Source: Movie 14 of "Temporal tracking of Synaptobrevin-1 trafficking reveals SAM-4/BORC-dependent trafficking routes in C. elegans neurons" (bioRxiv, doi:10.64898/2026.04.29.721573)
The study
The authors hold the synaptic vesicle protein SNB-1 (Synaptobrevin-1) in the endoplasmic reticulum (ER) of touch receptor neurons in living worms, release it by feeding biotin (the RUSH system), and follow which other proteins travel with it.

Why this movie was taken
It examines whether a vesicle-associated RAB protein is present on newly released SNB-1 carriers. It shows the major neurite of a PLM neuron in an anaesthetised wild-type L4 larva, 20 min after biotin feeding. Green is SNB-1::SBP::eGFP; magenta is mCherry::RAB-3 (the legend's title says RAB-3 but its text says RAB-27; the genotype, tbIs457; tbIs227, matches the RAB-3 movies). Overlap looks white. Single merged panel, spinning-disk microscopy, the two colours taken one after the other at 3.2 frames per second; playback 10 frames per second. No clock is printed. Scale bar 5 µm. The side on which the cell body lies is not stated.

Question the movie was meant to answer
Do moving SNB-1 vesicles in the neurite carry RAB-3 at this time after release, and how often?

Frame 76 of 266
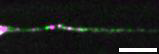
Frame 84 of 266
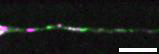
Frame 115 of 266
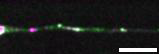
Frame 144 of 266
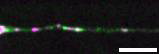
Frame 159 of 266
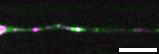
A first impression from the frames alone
An SNB-1 focus gains a RAB-3 spot in mid-neurite, and a mixed carrier later leaves outward from the same place. The notes report the parts separately; linked, they suggest RAB-3 loading en route. Around frames 99-107 an SNB-1 focus with little RAB-3 rests while a faint RAB-3 spot lies about 2 µm farther out. By frame 114 the separate spot is gone and the SNB-1 focus is elongated and pale. It stays mixed for about 10 s. SNB-1 with little RAB-3 then leaves first, and a slower remainder carrying both proteins moves outward and exits. If one membrane is involved, RAB-3 that arrived moving inward left moving outward on an SNB-1 membrane, so newly released SNB-1 could acquire RAB-3 in the axon and not only at the cell body. RAB-3 can also exchange with cytosol, so fusion would not be required. Two unfused vesicles resting and then moving together remain a strong alternative, and the signals are faint.

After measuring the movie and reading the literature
RAB-3 spot joins a paused SNB-1 cluster
Once, in one worm axon, a small RAB-3 spot stopped beside a resting SNB-1 cluster that already carried RAB-3, and about ten seconds later the cluster broke up and a RAB-3-rich carrier with some SNB-1 moved away, which looks more like vesicles sharing a pause site than one vesicle being loaded.

This is one event in one animal, and the tests that would settle its mechanism (raw separate channels, simultaneous imaging, tagging of the incoming RAB-3) cannot be run here.

Synaptic vesicles must collect the small GTPase RAB-3 between the Golgi and the synapse. The source paper finds about 6% of released SNB-1 carriers with it at 20 min, against 14-15% at steady state, and suggests it is added later. The first reader proposed that this movie shows the addition in the axon.

The encounter is real. A RAB-3 spot with little SNB-1 (M 967±43, G 127±64) moves inward from frame 97, rests about 2 µm from an SNB-1 focus, then joins it at frames 110-113. RAB-3 signal at the focus rises from 1057 to 2615 and the focus lengthens. From frame 145 the site empties: two green-rich carriers go first (M/G 0.26 and 0.37), then a slower RAB-3-rich carrier (G 596, M 1420) whose two colours speed up together near frame 159. Bleaching, saturation, colour leak and repeated frames do not explain this.

The linking story is weaker. The focus was not poor in RAB-3: before the visit it held about as much as the incoming spot, while an SNB-1 mover nearby reads zero. Green rose by about 730, more than the visitor carried, and faint SNB-1 signal enters from the inner side. The profile fits two spots about 0.45 µm apart at frames 113-127, as neighbours would give.

Several measurements cut against my own reading. The two-spot fit is weak from frame 128 and reversed at 136-139, and one elongated carrier was not excluded. The measured leavers miss about 30% of the M and 25% of the G in the focus. The outgoing carrier has 300-470 more G units than the visitor, so some SNB-1 did leave with RAB-3.

I favour temporary clustering at a pause site, then dispersal (about 65%); an already mixed carrier leaving later is next. Whose RAB-3 left, and whether carriers were tethered or fused, is untested.

The sequence repeats in 0 of 1 testable movie: in Movie 13 a RAB-3 mover crossed an SNB-1 focus without stopping. Movies 10-12 lack RAB-3.

Fig 3 and Supplementary Fig 4 count co-migration, not encounters. Nearest opened paper is PMC3103415, on shared pausing of presynaptic carriers; carriers are known to be heterogeneous in PLM (PMC11081264). A 2023 paper on stationary cargo clusters looks closer still but was not opened. What is left as new is one case with this marker pair.

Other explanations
1. RAB-3 transfer or fusion onto an SNB-1 membrane at the site (about 10%). For: outgoing G exceeds incoming G; colours co-move. Against: two-spot profile for several seconds; RAB-3 already in the focus. Untested: photoactivation.
2. A mixed carrier was in the focus since about frame 85 and simply left later; the incoming spot only added to the total (about 20%). For: net focus M 1022-1057, M/G 0.52-0.54, before the encounter. Against: outgoing M (1420±98) is above that pre-existing M, though not by enough to exclude it given the conservation errors.
3. Compression, chroma subsampling or sequential imaging creates the event (under 5%). For: hue jumps at x=112 and 128. Against: separate M track, sustained M step, and a bright RAB-3 blob giving G/M -0.03.
4. The incoming spot passed straight through (under 5%). No inward continuation is seen, though such passing occurs in Movie 13.

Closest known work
Nearest opened: PMC3103415 (passages): synaptic vesicle protein and active zone carriers in cultured neurons move together, share pause sites, and pause more when they meet. Same: joint pausing and joint movement. Differs: other cargo pair, pauses averaging 107 s, no RUSH. Left as new: only that the pair is released SNB-1 with RAB-3, in a living worm, once.
PMC11081264 (opened, passages): SV proteins travel in heterogeneous carriers in PLM; RAB-3 perhaps marks a subset. No en-route encounter in those passages. Its reference list names Vasudevan et al. 2023, J Cell Sci, 'Transport of synaptic vesicles is modulated by vesicular reversals and stationary cargo clusters', by title the nearest match; not opened (no search left), a lead only, which may remove what is left as new.
PMC5716593 (opened, passages): about 39% of mobile carriers co-transport RAB-3 and SNB-1 in wild-type touch neurons; same markers at steady state.
PMC10527734 (opened, passages): review; co-trafficking may be one vesicle or multi-vesicle packets.
PMC9894587 (opened, passages): RUSH of synaptobrevin 2 and synaptotagmin 1 in mammalian neurons; searching 'Rab3' gave no relevant passage.
PMC7873188 (abstract only): SV precursors pause at microtubule ends.

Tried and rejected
Bleed-through as the source of focus M: not supported by one SNB-1 mover (M/G -0.05); leak of RAB-3 into green not supported by the big blob (G/M -0.03). Bleaching: parked RAB-3 window flat, 5559-5910 across frames 85-260. Saturation and repeated frames: none. Assigning each protein to a lobe by colour: dropped because of chroma blocks. A ranking of M steps over all positions was dominated by the large RAB-3 blob (frames 13-50) and gave no usable null, so the step has no chance level. Matching the movie to the Fig 3C example: failed.

